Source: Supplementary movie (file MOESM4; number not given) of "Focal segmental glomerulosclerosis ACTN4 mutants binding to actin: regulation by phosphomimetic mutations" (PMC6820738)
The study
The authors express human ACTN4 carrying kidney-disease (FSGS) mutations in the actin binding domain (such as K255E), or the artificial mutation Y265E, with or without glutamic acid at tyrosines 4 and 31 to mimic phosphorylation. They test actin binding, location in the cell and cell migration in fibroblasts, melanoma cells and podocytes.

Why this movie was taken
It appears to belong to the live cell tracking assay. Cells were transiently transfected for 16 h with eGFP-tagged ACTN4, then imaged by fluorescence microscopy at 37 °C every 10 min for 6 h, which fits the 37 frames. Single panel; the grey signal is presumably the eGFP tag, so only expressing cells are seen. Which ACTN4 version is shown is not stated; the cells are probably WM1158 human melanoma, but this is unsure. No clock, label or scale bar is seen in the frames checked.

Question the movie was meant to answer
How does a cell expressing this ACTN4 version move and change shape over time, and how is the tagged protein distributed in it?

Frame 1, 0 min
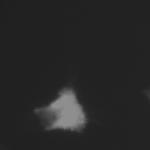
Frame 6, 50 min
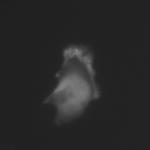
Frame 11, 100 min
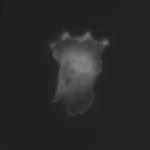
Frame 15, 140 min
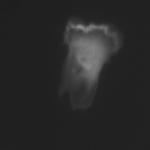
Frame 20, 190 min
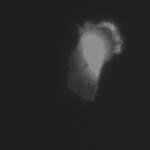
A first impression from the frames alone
A left-right asymmetry present at the start seems to outlast every front collapse and turn. Seen: at 0 min a dim sheet lies on one flank and the bright body is pushed to the other. A dim strip stays on that flank through 190-230 min, 270-320 min and, much reduced, beside the tail at 360 min. The body keeps close to the other flank from about 150 min. The lasting new lobes (190, 260-290 and 320-360 min) form on the side away from the sheet. The front nearly vanishes at 230-240 min, yet the next lasting lobe uses the same side, so the memory need not lie in the front itself. Inference: off-centre body position, long-lived adhesions under the sheet or an uneven contractile cortex could carry it. A 150 min bright spot on the opposite corner is an exception, and one cell could do this by chance.

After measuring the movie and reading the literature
Lopsided crawling cell, but no proven memory
One crawling melanoma cell keeps a thin flap on its left-rear side for the last four hours of the movie, but this lopsidedness was interrupted at 70-90 min, so it is not shown to carry over from the start, and one cell making one turn cannot show that the flap decides where the next front grows.

Whether the thin side predicts the next front needs many cells and many collapses. This movie offers one cell and one turn, so the memory claim cannot be properly tested here, and the checks that could be run do not support it.

The first frame matches the panel labelled Y4/31E-eGFP in Fig. S2A, a version that does not bind actin and spreads through the cytoplasm. A dim sheet is therefore probably a thin one (inference).

The left rear is dim at 0-40 min (index +0.10 to +0.16, with a hand-set axis). The difference is absent or reversed at 70-110 min (-0.03, +0.02, -0.13, -0.04, -0.01), in 12 of 12 settings, and returns for 25 of 25 frames from 120 min. Raw rows agree at 90-110 min. A second measure, the gap between bright body and outline, is less kind to this reading: the left gap is wider in 34 of 37 frames, and the right only at 70, 80 and 90 min. Both agree on a break at 70-90 min. The early patch also nearly loses overlap with itself, down to 10 pixels at 30 min. So the late strip is real; its identity with the first sheet is not shown.

Of 19 protrusive frames before the cell meets the border, 10 lean right, 5 are even and 4 lean left, with no correlation with the asymmetry one frame earlier (r = 0.02). With the sheet present, growth was leftward at 10, 130 and 150 min (-0.57, -0.40, -0.81). Against my reading, 7 of 7 protrusive frames from 190 min lean right, and 2 of 2 front dips with a clear sheet were followed by a right-leaning front. The two earlier dips, followed by nearly even fronts, came when asymmetry was already weak and so test the idea poorly.

The simplest account is one clockwise turn, from about 80 to 29 degrees, in which the body follows the leaning front and leaves a thin rear margin behind. That mechanism is untested. Right growth at 110-120 min precedes the signal asymmetry but not the gap asymmetry, so the order is unsettled. A short steering role for the left rear remains possible.

The other four movies, one cell each with other ACTN4 versions, cannot decide. The source figures that show this tracking (4, 5D, S2) plot only step length and tag distribution. Collapse and re-growth of lamellipodia is known (PMC3914813), as are quiet flanks and rears (PMC7463699). What is left is one example.

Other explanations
1. Polarity memory from 0 min, held outside the front (body or centrosome position, adhesions, cortex): about 7%. For: the gap measure is left-wide in 34 of 37 frames, and the sign after the break equals the sign before it. Against: both measures break at 70-90 min; early patch overlap falls to 10 px; fronts at 30-50 min, just after the early asymmetry, are even (+0.02, +0.04, -0.11), and at 10 min growth is on the left (-0.57).
2. A shorter steering effect after 120 min, the pinned left rear helping to swing the front right: about 20%. For: 7 of 7 protrusive frames from 190 min lean right; 2 of 2 dips with a clear sheet were followed by a right front; front-rim side is positive in every frame from 100 to 350 min; lagged correlation rises to 0.49 at 60 min. Against: left growth at 130 and 150 min (-0.40, -0.81) with the sheet present and no right bias of new growth at 140 (+0.05); a smooth series (lag-1 r = 0.82), n = 22, one turn, so these frames are not independent. Not excluded.
3. Display or codec effect as whole cause: about 3%. Clipping sharpens the body edge after 180 min and codec speckle is seen at 340 min, but the strip is visible before clipping.

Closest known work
Nearest opened: PMC3914813. Same: lamellipodia form, collapse and re-form, a stabilised one sets direction, and lateral ones lower directionality. Differs: a model, no left-right flank sheet.
PMC7463699 (opened): non-protruding sides and rear versus protruding front, rear often set first, dry mass distribution. Same: quiet flanks against an active front. Differs: front-rear, not left-right; no turn after collapse.
PMC10881163 (opened): transient protrusions and irregular tail retraction in fibroblasts; a rear that stabilises direction in keratinocytes. Differs: front-rear axis, other cells.
PMC2752299: tried, not available. PMC3009746, PMC2808253: search openings only. Searches for rear steering of turning and fibroblast reorientation did not return the papers I recalled.
Left as new: only one example of a left-right lopsided rear during a turn; no new rule.

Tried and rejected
A first measurement with a freely tracked axis flipped front and rear and was discarded; a check redid it. Twelve settings did not restore the signal asymmetry at 70-110 min, but the gap measure restores it at 100-110 min, so the agreed break is narrowed to 70-90 min. Not run: sensitivity of the 0-40 min values to the hand-set axis. Lagged correlation (at most 0.49, n = 22 smooth points) is not treated as proof. Brightness asymmetry in the other movies partly reads bound or clustered tag, so they are not clean controls. The same index detects the visible strip at 150-220 min and the constant bias in Y4/31/265E.

